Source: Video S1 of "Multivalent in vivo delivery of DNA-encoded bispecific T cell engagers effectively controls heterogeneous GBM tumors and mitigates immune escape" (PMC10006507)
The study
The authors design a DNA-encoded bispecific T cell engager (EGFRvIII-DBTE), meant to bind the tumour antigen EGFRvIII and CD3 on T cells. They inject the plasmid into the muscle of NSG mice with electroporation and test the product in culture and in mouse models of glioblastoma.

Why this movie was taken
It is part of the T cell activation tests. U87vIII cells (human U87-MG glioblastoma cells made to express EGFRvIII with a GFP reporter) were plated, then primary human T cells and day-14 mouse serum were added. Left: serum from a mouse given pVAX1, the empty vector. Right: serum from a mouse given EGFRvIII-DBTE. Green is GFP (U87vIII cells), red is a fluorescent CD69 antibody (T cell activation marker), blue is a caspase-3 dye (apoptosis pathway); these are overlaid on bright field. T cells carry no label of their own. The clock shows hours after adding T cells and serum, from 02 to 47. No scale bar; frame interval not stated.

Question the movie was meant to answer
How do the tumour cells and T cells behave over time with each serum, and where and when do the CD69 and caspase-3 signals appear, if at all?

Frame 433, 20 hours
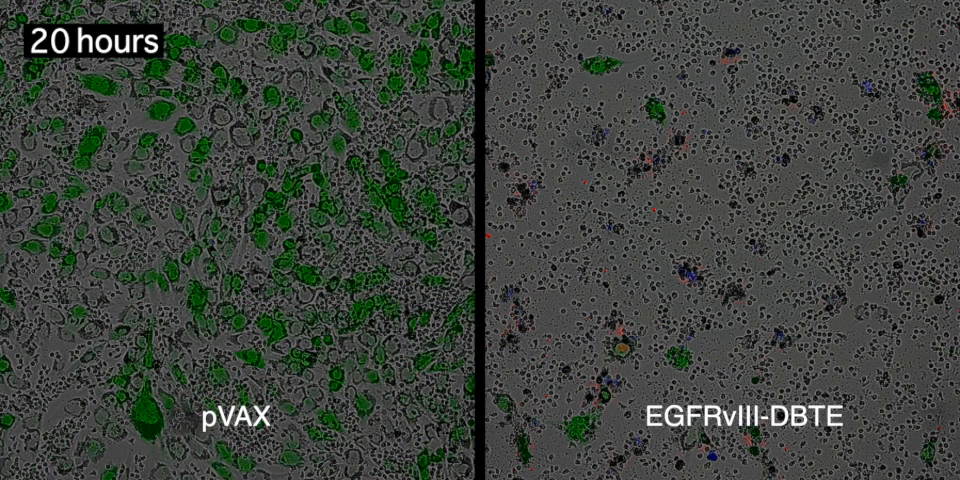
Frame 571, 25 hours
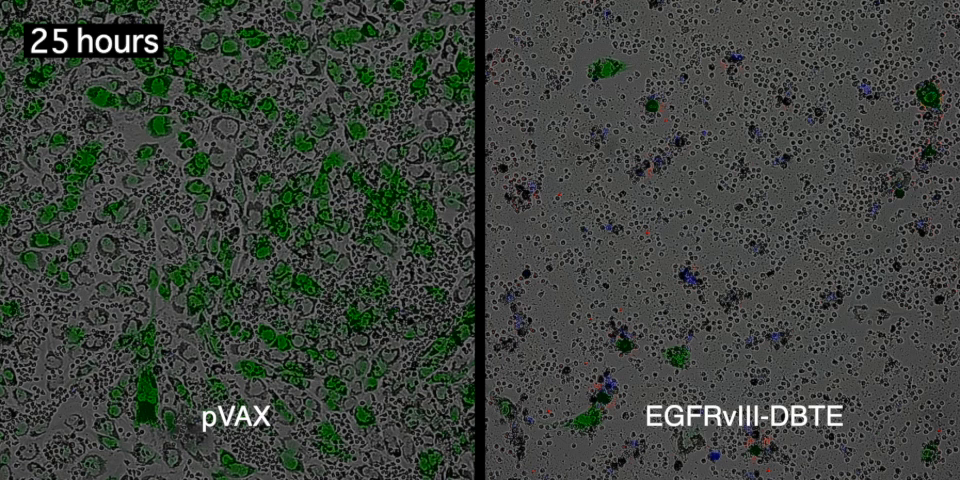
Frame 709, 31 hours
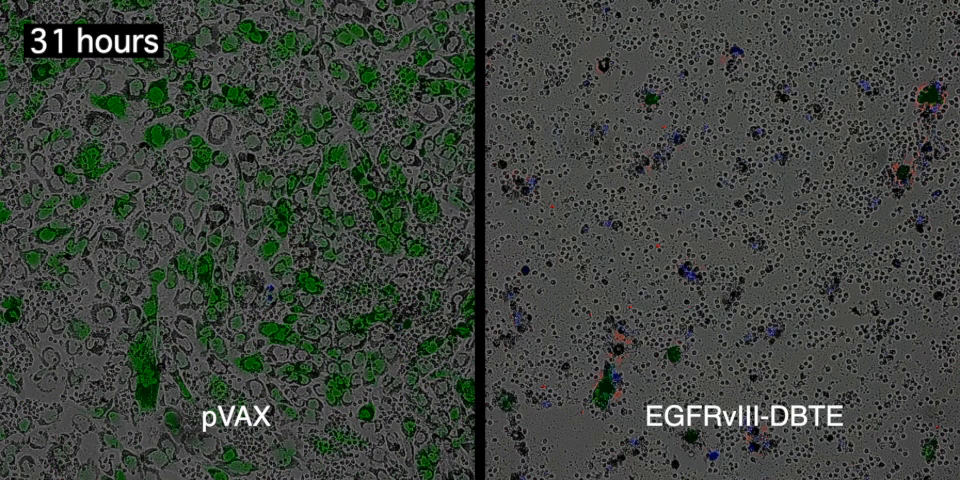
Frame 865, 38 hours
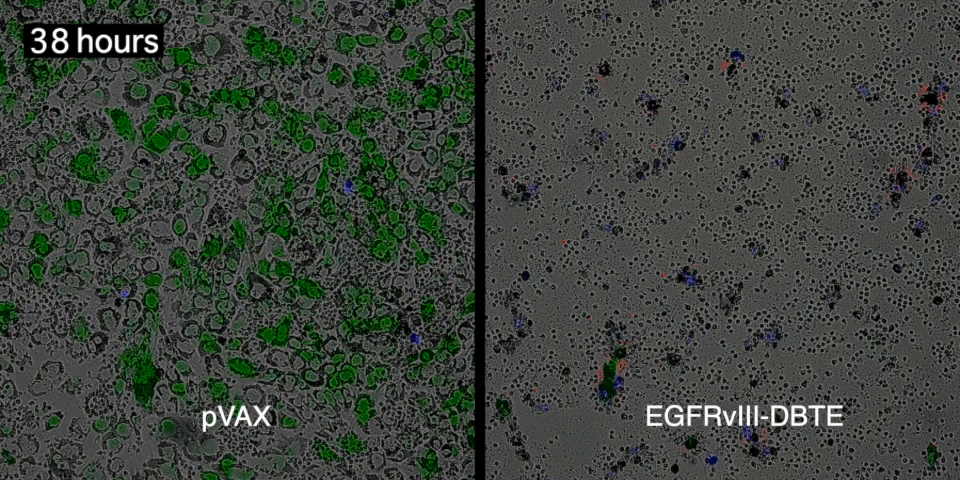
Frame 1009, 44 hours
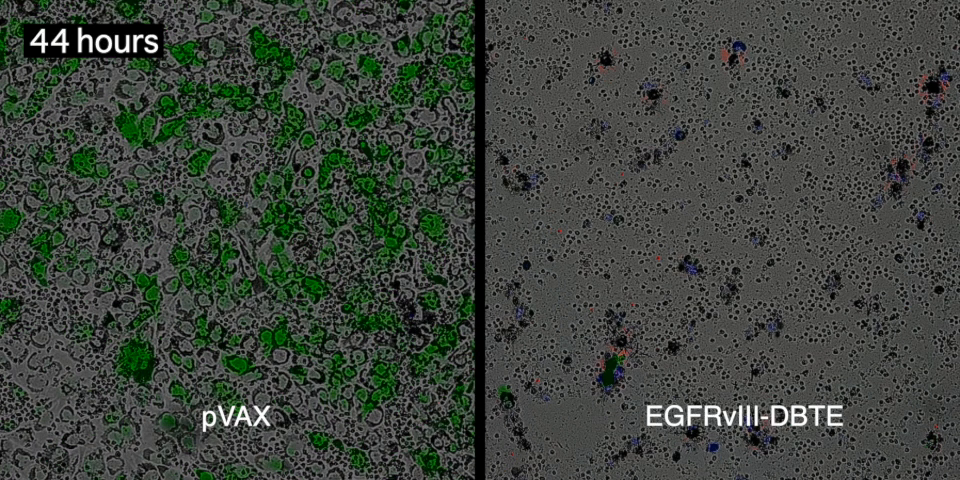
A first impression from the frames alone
T cells switch from crawling to near standstill once targets are mostly gone, while control T cells keep moving. Frames: with DBTE serum about half of T cells are elongated at 14 hours and a fifth at 20. The share keeping their place over an hour rises from about 31% (20-21 hours) to about 72-81% from 30 hours. With pVAX1 serum it stays near 12-18%, although those T cells show no clear CD69 rims. Motility therefore does not follow CD69, and it persists only where a living tumour layer remains. Inference: tumour cells may supply a surface, chemokines or mechanical jostling that keeps T cells moving. Alternatively, activated T cells may have exhausted themselves, used up the medium or died without caspase-3 signal.

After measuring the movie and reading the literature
T cells crawl, then freeze after tumour killing
In one dish where an engager-containing serum made T cells destroy almost all tumour cells, the T cells later rounded up and gradually came to a near standstill, while T cells among surviving tumour cells in the one control dish kept changing place.

The cause cannot be proved from this film: there is one dish per serum, no T cells kept alone, no viability dye and no add-back of tumour cells or medium.

The late standstill itself is real. The movie holds one true image per hour. Across 46 hourly images, corrected for stage shifts, 10% of T cells in the engager dish kept their place for an hour at 14 h (chance 5%), 29% at 20 h, 64% at 30 h and about 75% at the end. The elongated share fell from 46% to about 25%. In the control dish 12-21% kept place throughout. Repeat detection within an hour is 96-98%, stage shifts were checked independently, and neighbours do not move together as in flow.

The change is gradual and late. Tumour GFP was down to a tenth by 12 h, yet elongated T cells still moved over bare plastic until about 17 h. A tumour layer is therefore not needed as a surface. Run-down of an activation burst after antigen is lost fits better, as an inference.

The dish offers a partial, unplanned test. T cells near surviving green tumour cells kept place less than those near dead clumps in 25 of 26 hours and around 6 of 6 remnants. Compared only with dead clumps nearby, 5 of 6 remnants show it and one does not (57 of 76 remnant-hours). After remnants lost GFP, neighbours moved towards the field average at 4 of 5 sites and the other way at one. This suggests a local influence of living targets; whether by antigen or by pushing is untested.

T cell death is the main rival. Late cells stay round and bright-edged and do not decline in number, which argues against gross lysis only. Spent medium is possible, though the crowded control dish keeps changing. Fine debris becomes still on the same schedule. I read this as the end of stirring by T cells, but sticking is not excluded. In the control, crawling cannot be told from jostling at hourly sampling.

Red is absent in the control, but displayed red in the movie disagrees with Fig. 3C, so the CD69 claim is left open.

The paper says only that T cells migrated toward tumour cells; Figs 1-4 and 7 plot no T cell motion. Antigen-raised CTL motility is known (PMC4011687). What remains new is the delayed arrest after clearance, in one dish.

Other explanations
1. T cell death without caspase signal, e.g. activation-induced death (about 22%). For: immobility over 5 h; round; core darkens (-45 at 5 h to -51 at 46 h) and profile narrows. Against: bright halo persists and the profile resembles freshly seeded cells; spots do not fall (801 at 2 h, 1251 at 46 h); blue lies in clumps in the region viewed. Not excluded: no viability dye.
2. Spent or acidified medium (about 15%). For: field-wide and gradual; 100 uL well, no feeding described; lactate and glycolysis block inhibit T cell migration (PMC4504715). Against: the pVAX well holds many more tumour cells and keeps changing; a gradient around remnants is not expected. Activated T cells could still use medium faster than resting ones; untested.
3. Settling, sticking or loss of fluid disturbance (about 10%). For: debris freezes on the same schedule; even clumps match less before 18 h. Against: no coherent local shift; cells change shape too. That crawling T cells stir the debris is inferred.
4. Registration, detection or compression artefact (about 3%): checks speak against it.
5. pVAX only: growing tumour cells may jostle T cells, or crowding may lower matching. Same-image re-detection is 96%, but hourly frames cannot separate crawling from passive displacement; coherent local movement is slight (0.20-0.26 v 0.13-0.16).
6. Local gradient only: remnants move and disturb neighbours, or unlabelled tumour edges are counted. Round-only, farther ring keeps it, but does not exclude pushing.

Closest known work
Nearest: PMC4011687 (opened by keyword): mouse CTL on keratinocytes, 30 h; activation mobilises CTL, cognate antigen raises displacement almost threefold, co-culture conditions change CTL death. Same: motility depends on activation and antigen. Left as new: a delayed bulk rounding and arrest after target clearance by a bispecific engager; not found in the passages read.
PMC4288473 (opened, abstract only): CAR T cells in nanowells change polarisation and motility with number of tumour encounters; single-target killers die more (50% v 28%). Differs: small caged groups, no bulk standstill.
PMC8100528 (opened by keyword): activated human CD8 T cells scan or round up depending on astrocyte or neuron partner. Differs: about 2 h tracks, no killing-driven loss of partner.
PMC4504715 (opened by keyword): lactate and glycolysis block reduce T cell migration; supports the medium rival.
PMC8484462 (opened): label-free T cell killing; no motility decline in passages returned.
PMC8771540, PMC5486173, PMC3871694, PMC5747518: search listings only, not opened.

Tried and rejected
Came out against or unclear: one of 6 remnants shows no local effect and one of 5 sites does not recover after GFP loss; debris freezes with the cells; elongation at 20 h is 0.35, not a fifth; a first before/after look at single sites was too noisy. Rejected: duplicate frames (one image per hour used), registration error, coherent flow, field edge as source of the gradient (edge 0.56, inner 0.59, live-near 0.48), uneven detection near live v dead. pVAX shape comparison dropped. The near-remnant comparison was unplanned, so its P value is exploratory. Ten literature searches showed no report of this delayed arrest among the listings; a limited search of open papers.

